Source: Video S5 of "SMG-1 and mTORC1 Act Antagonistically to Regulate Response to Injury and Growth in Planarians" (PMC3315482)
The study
The authors use RNA interference in the planarian flatworm Schmidtea mediterranea (asexual strain) to test what SMG-1 and components of the mTOR pathway do in stem cell proliferation, regeneration and growth.

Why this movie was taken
It is part of the description of animals after RNAi of Smed-tor, the planarian homolog of TOR. Animals were injected with Smed-tor double-stranded RNA (two rounds of injections for this gene) and cut in front of and behind the pharynx; the middle pieces (trunks) were kept, so each has an anterior and a posterior wound. The trunks are filmed alive with food at 7 days of regeneration. A companion movie shows control RNAi trunks at the same stage. No fluorescent marker is mentioned; this appears to be ordinary light imaging of whole animals, in a single view. The food is not labelled in the frames. Frame interval, total duration and scale are not given.

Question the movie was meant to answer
How do Smed-tor RNAi trunks move and behave when food is present at this stage?

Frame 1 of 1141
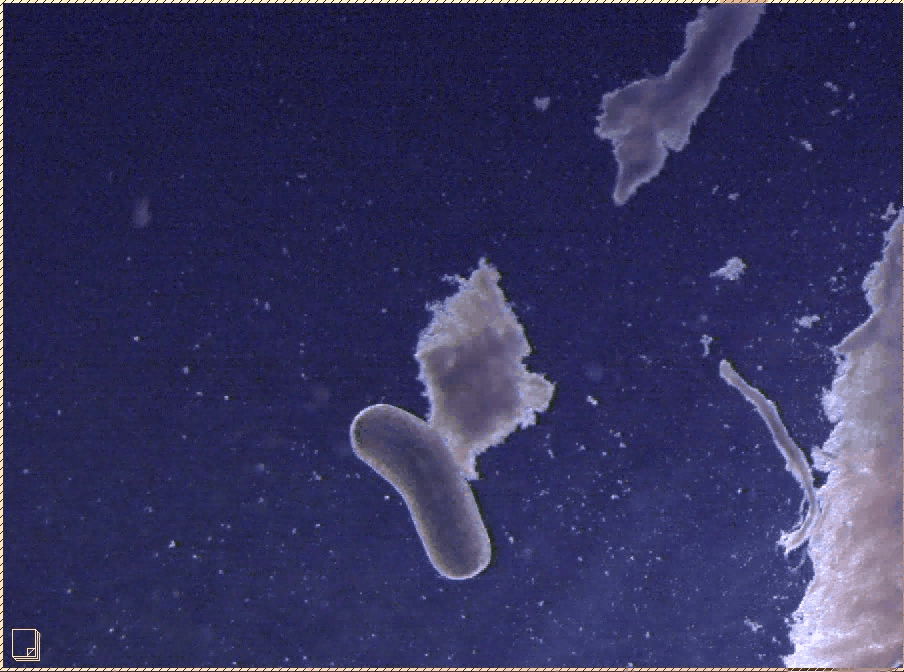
The smooth, bean-shaped body is most likely the Smed-tor RNAi trunk, and the ragged masses around it are probably food, perhaps liver; the thin strand beside the largest mass looks like a torn shred of it. A planarian trunk keeps gut, body-wall muscle, ventral nerve cords and pharynx, but has lost its brain and eyes. Normally, neoblasts, the dividing stem cells, supply cells for a pale blastema at each wound, and by about seven days a control trunk typically has new eyespots and a forming brain. Planarians glide on beating ventral cilia, steer with muscle, sense food chiefly through the head, and feed by extending the pharynx from the ventral side. TOR kinase couples nutrients and growth signals to protein synthesis and cell growth, so its loss could limit regrowth; the movie asks what behaviour remains.

Here the trunk has closed both wounds, since its outline is continuous, but both ends are blunt and alike, with no eyespots, tapered head or distinct pale blastema that I can resolve. That fits poor outgrowth, though a contracted posture could also round the ends. Its flank touches or overlaps a food piece, yet no pharynx is visible; one frame cannot show whether it is feeding, gliding or at rest.

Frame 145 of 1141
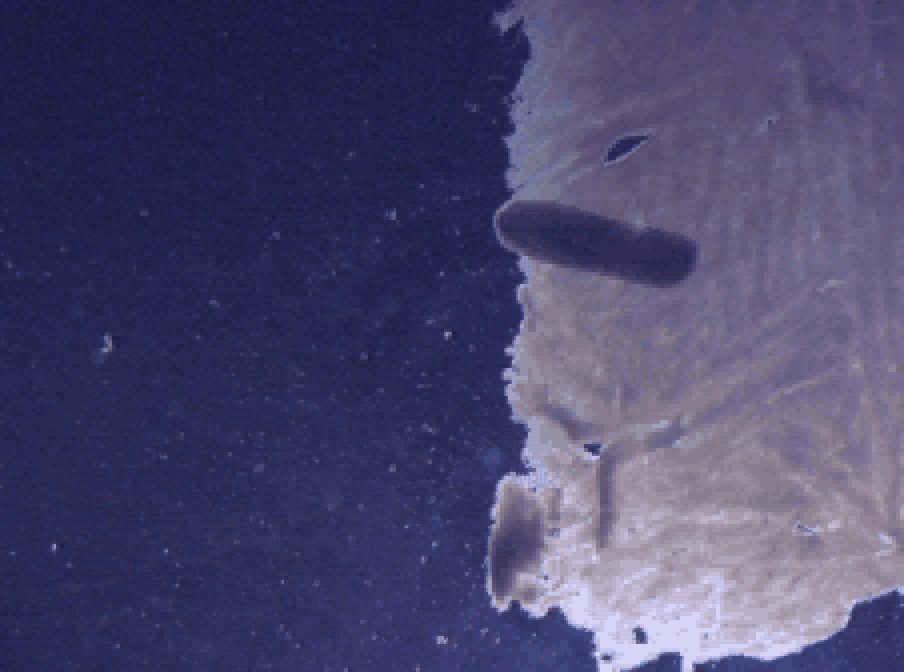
The trunk can still travel, turn and move onto a large food piece, so ciliary drive and muscle steering appear to survive at least partly after *Smed-tor* RNAi. The same animal is almost certainly followed throughout: it slips out of view only briefly as the field moves after it, and reappears at the same place relative to the small food piece. Its departure from that piece falls in a jump right after the first frame, so whether it had been feeding there cannot be judged. It then curves smoothly through roughly a right angle toward the large sheet, meets the margin by about frame 91, and advances with one end leading until nearly its whole length overlaps the food. Its progress without obvious squeezing waves suggests gliding on ventral cilia, with muscle setting the bends.

The leading end, presumably anterior, stays blunt and shows no resolvable eyespots, so locomotion and polarity do not seem to need a fully rebuilt head. Intact planarians use chemosensory cells, mostly in the head, to find food; remaining sensory and nerve-cord circuits could guide this trunk, but one approach could be chance. It is still moving at the end, and no pharynx is visible, so contact is not yet feeding.

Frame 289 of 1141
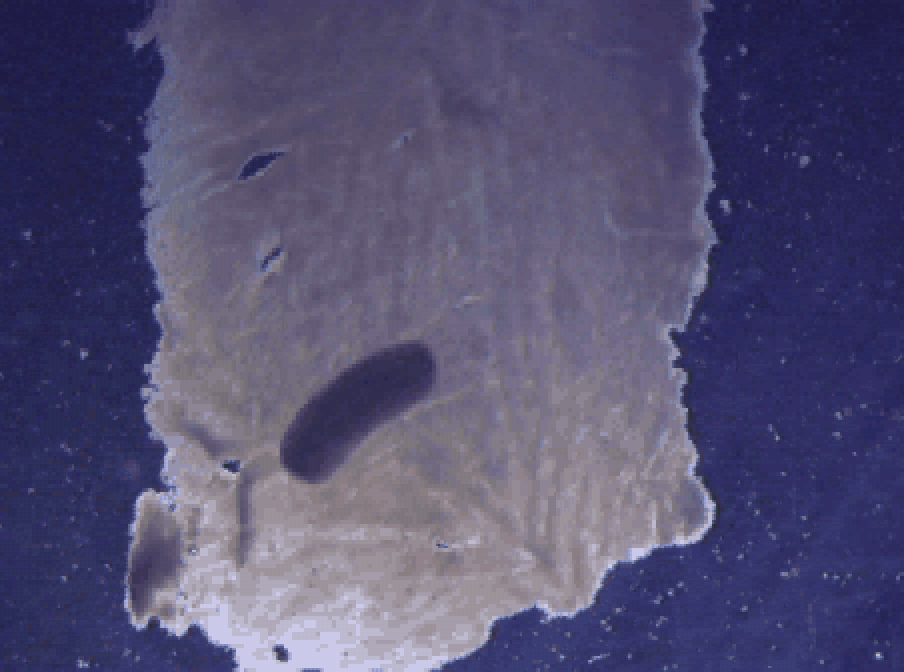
The trunk keeps gliding along the food rather than settling to feed, and it makes a long, controlled turn. Measured against a fixed tear in the sheet, it advances lengthwise from the edge into the interior with the same end leading. It slows as it bends into a C, swings that end through more than a right angle, then straightens on its new heading. Ventral cilia probably drive the travel while body-wall muscle on the inner flank shortens to steer, so nerve-cord and muscle coordination persist. The leading end narrows briefly, then blunts again, so some of the blunt shape depends on posture and is not by itself evidence of failed regrowth.

The turn keeps the animal within the food, which could be chemosensory or simply exploratory. The earlier "mounting" is less certain: a pale slit edge stays fixed to the sheet while overlapping the trunk, so it may be sliding beneath translucent food. No pause or pharynx is visible.

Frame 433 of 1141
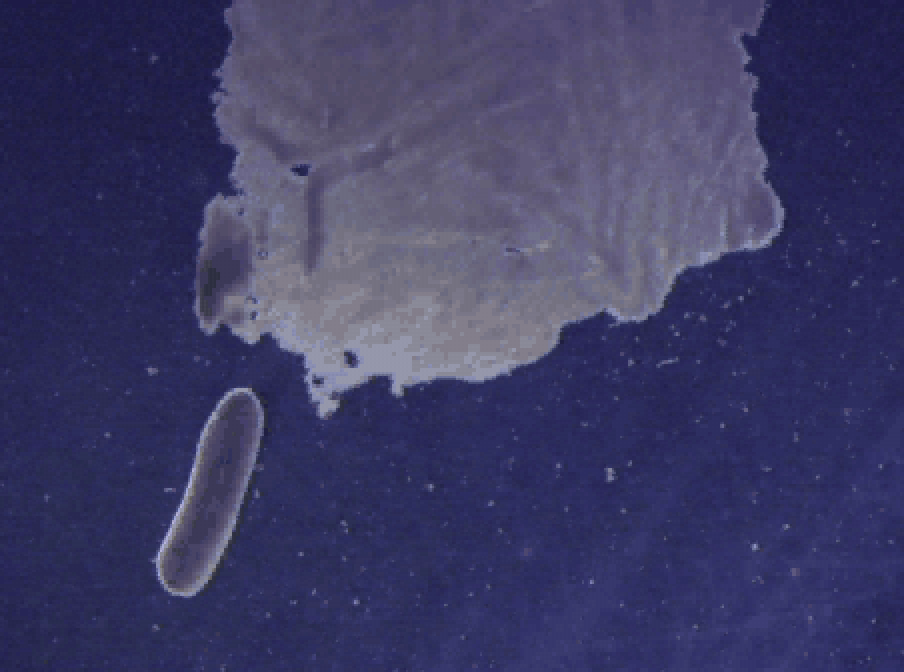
The trunk abandons the food without switching from travel to feeding. With the same end leading, it glides lengthwise across the sheet at a nearly steady pace, veers twice with shallow bends, passes over a notch in the margin and continues into open water without a visible pause. Steady translation without obvious squeezing waves again fits beating ventral cilia steered by body-wall muscle, so long contact with food neither stalls this motor system nor redirects it at the edge.

A feeding planarian normally stops, holds onto the food and extends its pharynx, and none of that is visible here. The staying turn seen earlier therefore looks more exploratory than food-guided. Missing or immature head chemosensory and brain circuits probably weaken the response, but low appetite or a direct effect of TOR loss is also possible; the control trunks are needed to tell these apart. The body hides the food margin as it crosses, which favours travel over the sheet and weakens my earlier suggestion that it slid beneath.

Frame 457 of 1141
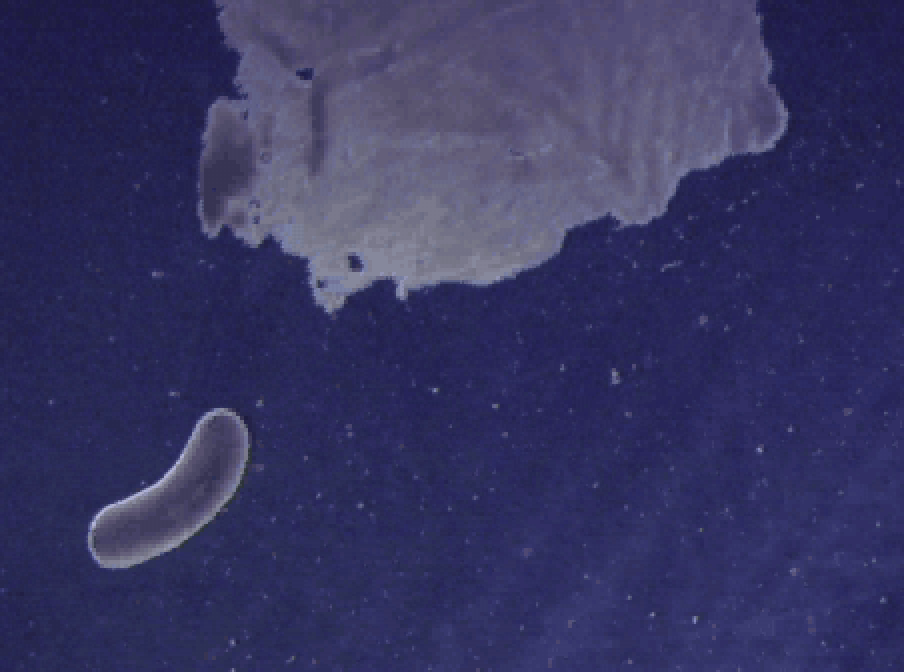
The trunk keeps gliding away from the food and begins a new turn in open water, so losing contact does not make it stop or double back. Measured against the food's torn margin, its trailing end advances about half a body length while the leading end swings by roughly 45 degrees, and the straight body becomes a smooth arc. Body length and width change little. That suggests the muscle on the inner flank shortens while the opposite flank lengthens, with ventral cilia probably still supplying thrust; no squeezing wave is visible.

This steering occurs without the food's edge to push against, so nerve cords and muscle can evidently generate a turn on their own. The new heading carries the animal past the food rather than back to it. This fits undirected exploration, although one turn cannot exclude a later return. The leading end remains broadly rounded with no resolvable eyespots, but this view cannot show whether any brain tissue has formed inside.

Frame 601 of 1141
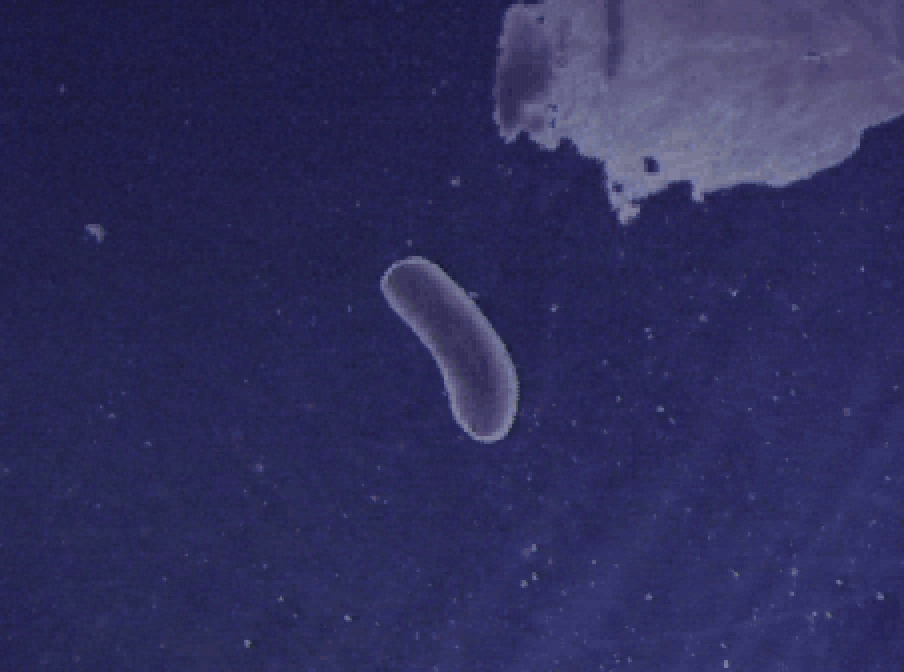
The trunk makes two opposite turns in open water, ends up heading back toward the food, then steers away without touching it. It first completes the bend it had begun, folding into a hook that brings it to a near standstill, and straightens on a course parallel to the food's lower margin. It then turns the other way, swinging its leading end outward and round until the body folds into a C; travel drops to about half its gliding speed there, and the inner flank creases near the trailing end. The crease disappears as the animal straightens and speeds up, so it is probably body wall buckling over strongly contracted muscle rather than a defect at the wound. Muscle evidently sets both turns, one on each flank, while ventral cilia probably keep supplying thrust.

The return softens my earlier reading that the trunk was simply passing the food by: a cue from it could have prompted the second turn. Yet within about half a body length of the margin, the leading end bends further to the same side, away from the food, bringing that second turn to well over half a circle in all. That fits looping exploration better than homing. The front stays blunt, with no resolvable eyespots.

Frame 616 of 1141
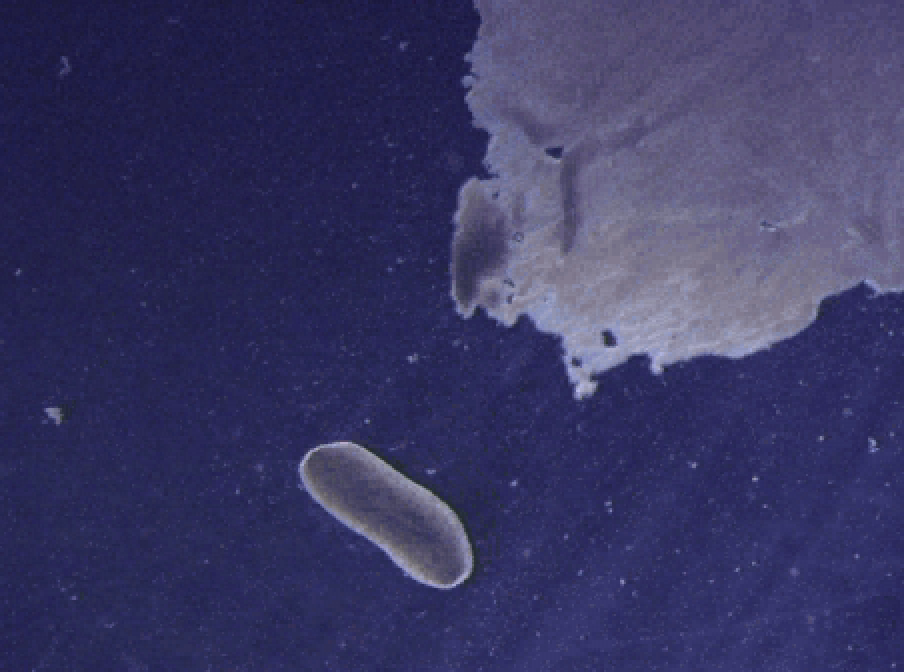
The trunk continues the same turn away from the food, now mostly by pivoting rather than travelling. Food and animal shift together as the view moves, but relative to the torn margin the trunk advances only about a tenth of its length. Its leading end swings outward while the trailing end moves slightly toward the food, rotating the body by roughly 20 degrees. The body curves, then partly straightens by the end, as if muscle shortened on the inner flank and then relaxed, with ventral cilia probably giving gentle thrust.

The trunk also looks slightly broader, especially toward the front. That would fit mild lengthwise contraction, showing again that posture affects how blunt the end appears. It neither heads for the nearby food nor visibly extends a pharynx. This supports looping exploration over homing, but the interval is too brief to judge its appetite or ability to sense food.

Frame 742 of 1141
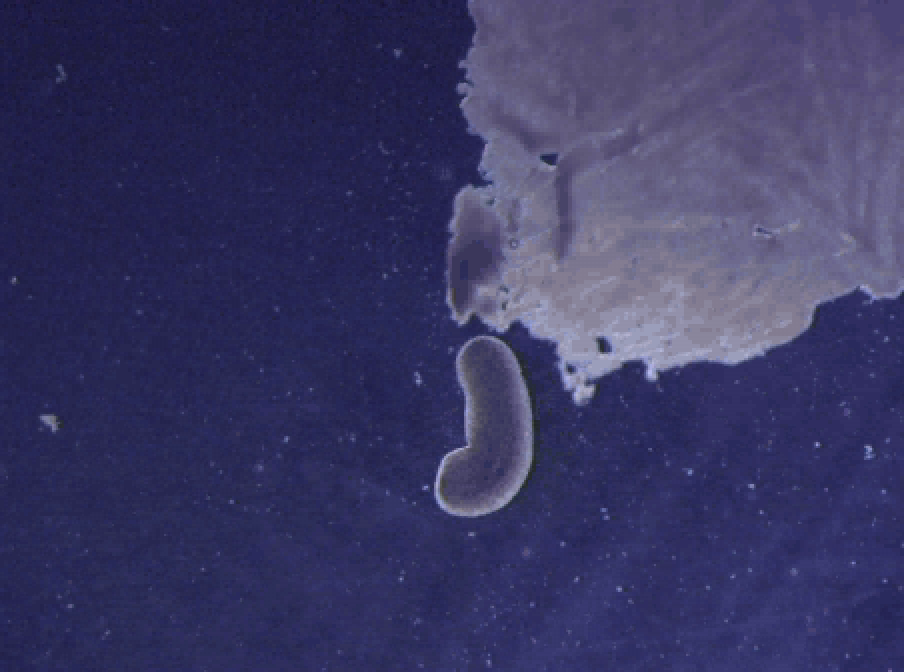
The trunk makes two sharp turns in opposite directions and ends with its leading end just short of the food's margin, facing it. It first swings back toward the food's side, straightens and glides alongside the food, then folds into a hook, crosses below the food, and bends back the other way toward it. At both hooks a deep crease forms on the inner flank near the trailing end; the first vanishes on straightening, supporting transient buckling over contracted muscle. Either flank can therefore drive a strong turn, as in the earlier open-water loop.

The leading end twice becomes narrow and angular, then rounds again, most clearly before the final turn. Probably muscle lifts or tilts that edge; intact planarians often raise and sweep the head to sample the water. The renewed approach weakens my case against homing: food odour may be making the trunk turn, though random turning near food remains possible. No contact or pharynx is visible.

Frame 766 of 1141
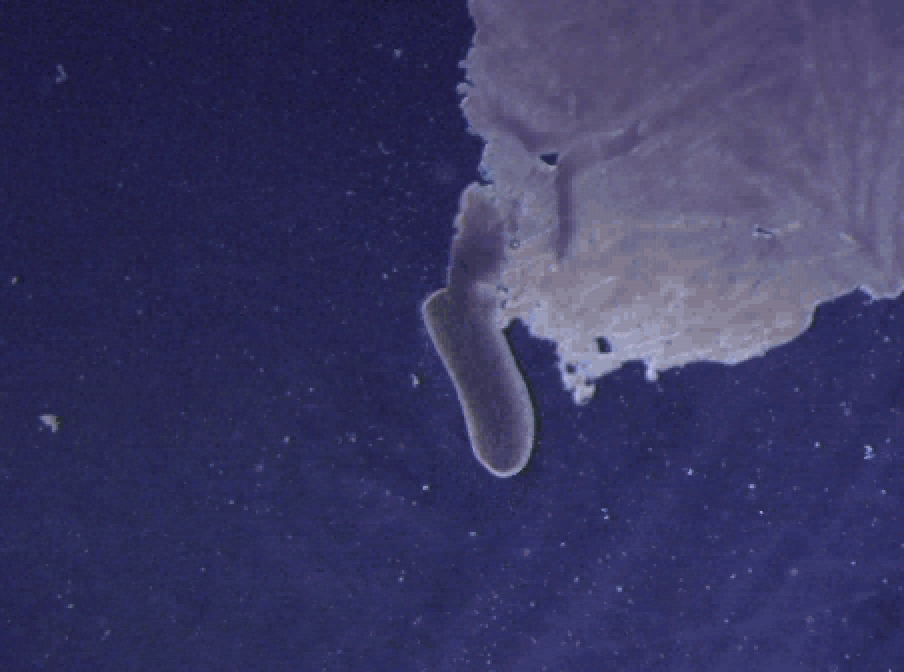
The trunk regains contact with the food, and its leading end starts to overlap a loose flap at the margin without a visible pause. The hooked rear opens first: the inner-flank crease fades as the body straightens, consistent with muscle there relaxing. The animal then glides forward about a quarter of its length, probably on ventral cilia, and the trailing end follows at a similar pace before and after contact. The deep crease was therefore again a posture and not a lasting defect.

Just before touching, the front bends outward, giving the body a brief shallow S and aiming it at the flap's outer edge rather than the main mass. The approach is compatible with attraction to odour, but this late veer and the lack of slowing argue against precise homing. The front's outline is lost where it meets the similarly toned flap, so I cannot tell whether it lies above or below. No pharynx is visible, and contact is too new to judge feeding.

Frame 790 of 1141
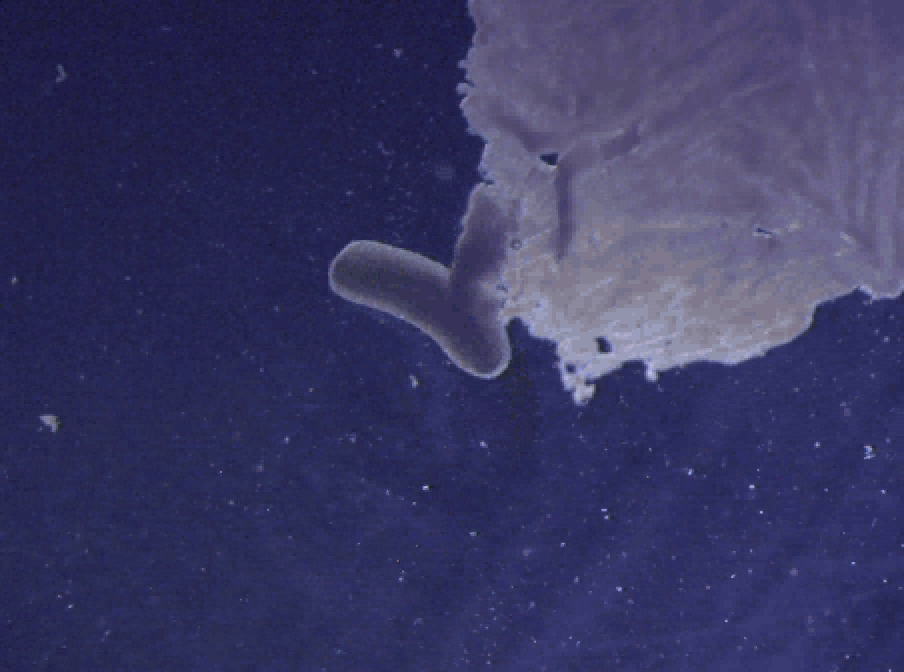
The trunk brushes the food and leaves again: its leading end turns outward within moments of contact and heads into open water. Over this interval the trailing end advances about half a body length at a fairly steady pace, while the front veers by roughly 50 degrees, so touching the flap triggers neither a pause nor visible gripping.

The bend stays beside the flap as the body passes through it, starting near the front and reaching mid-body. The rear thus follows the front's path, probably because contraction on the outward-facing flank shifts backward along the body while ventral cilia keep supplying thrust.

The front emerges rounded, with no resolvable eyespots, so the earlier overlap was only a graze. This weakens food attraction as the reason for the last approach, though the turn could be avoidance of touch or simple exploration. The trailing half still lies against the flap, but it is sliding past and no pharynx is visible.

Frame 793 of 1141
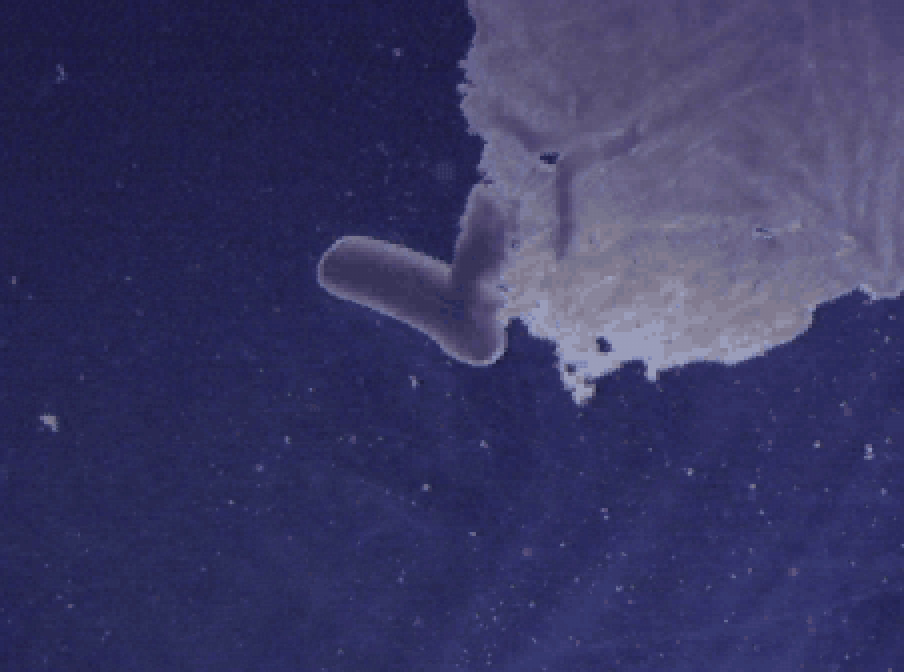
The trunk keeps sliding out past the flap at an unchanged, gentle pace, with no sign of stopping to feed. Measured against the unmoved food margin, the leading and trailing ends each advance only about a twentieth to a fifteenth of the body length. The front holds its heading into open water and the rear draws in behind it. Because both ends move by similar amounts and overall length barely changes, continuous thrust from ventral cilia remains more likely than a pull by muscle, which would shorten the body first.

The flap neither shifts nor stretches as the rear passes, so the animal does not appear to be gripping it through mucus or a pharynx, supporting the earlier reading of a graze. The remaining bend lies toward the rear, as expected if the turn is still passing backward, but the interval is too brief to add much. Small dark flecks on the body are compression effects, not anatomy.

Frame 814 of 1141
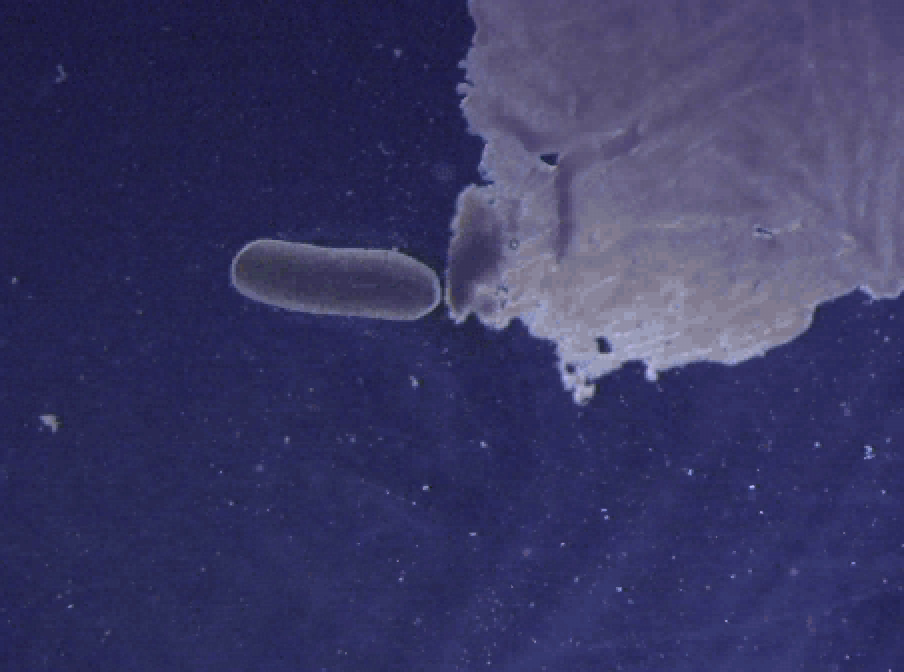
The trunk completes its exit from the food and straightens without stopping to feed. Its leading end advances by roughly 40% of a body length at a nearly constant pace, and its trailing end follows until a narrow gap of open water opens behind it. The rear bend fades as that part clears the flap, so the turning contraction has probably passed backward and relaxed, while ventral cilia keep supplying thrust. The front turns slightly further the same way.

The flap stays put as the rear slides off, moving by about 1% of a body length at most. The animal's steady pace and clean separation therefore argue against gripping by the pharynx and against strong adhesion through surface mucus.

With the whole outline free and extended, both ends remain broadly rounded, with no resolvable eyespots or distinct pale blastema. Because the animal is neither hooked nor visibly contracted, posture alone is a less likely reason for the blunt ends, and limited outgrowth remains possible; internal regeneration cannot be judged.

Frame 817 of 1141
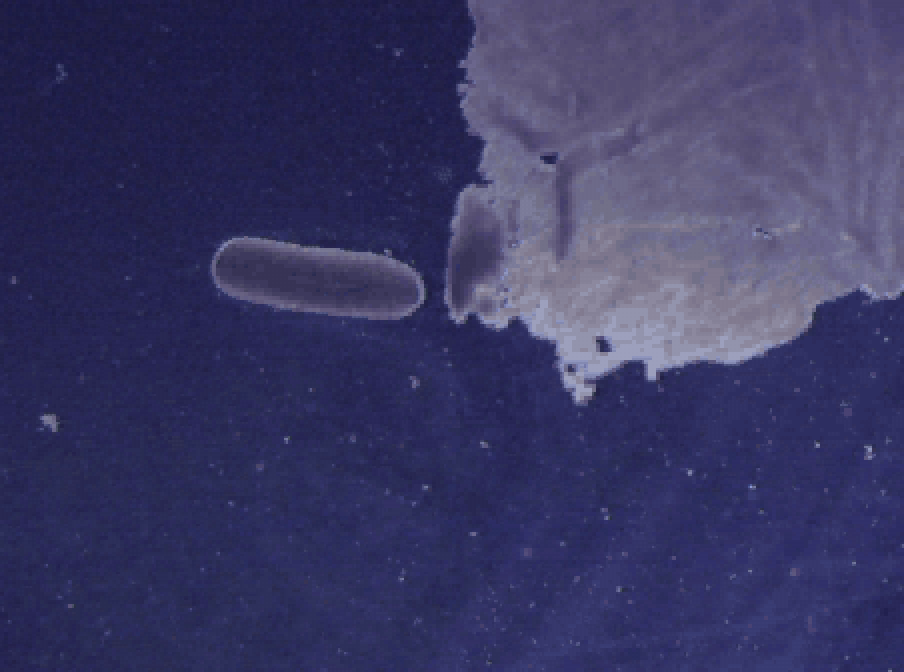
The trunk keeps gliding straight away from the food, so losing its last contact prompts neither a stop nor a turn back. Its leading end advances by just under a tenth of a body length and its trailing end by nearly as much, widening the gap behind it. Because both ends move together and length barely changes, steady thrust from ventral cilia still fits better than stretch-and-pull by muscle. The remaining slight bend eases, probably as flank muscles return to even tone.

The flap stays in place and no strand links it to the animal, so there is no evidence of lasting attachment or feeding. The trunk shows almost no further movement at the very end, but that is too brief to call a pause and may be a repeated frame. Both ends remain blunt, which adds no new evidence about regeneration.

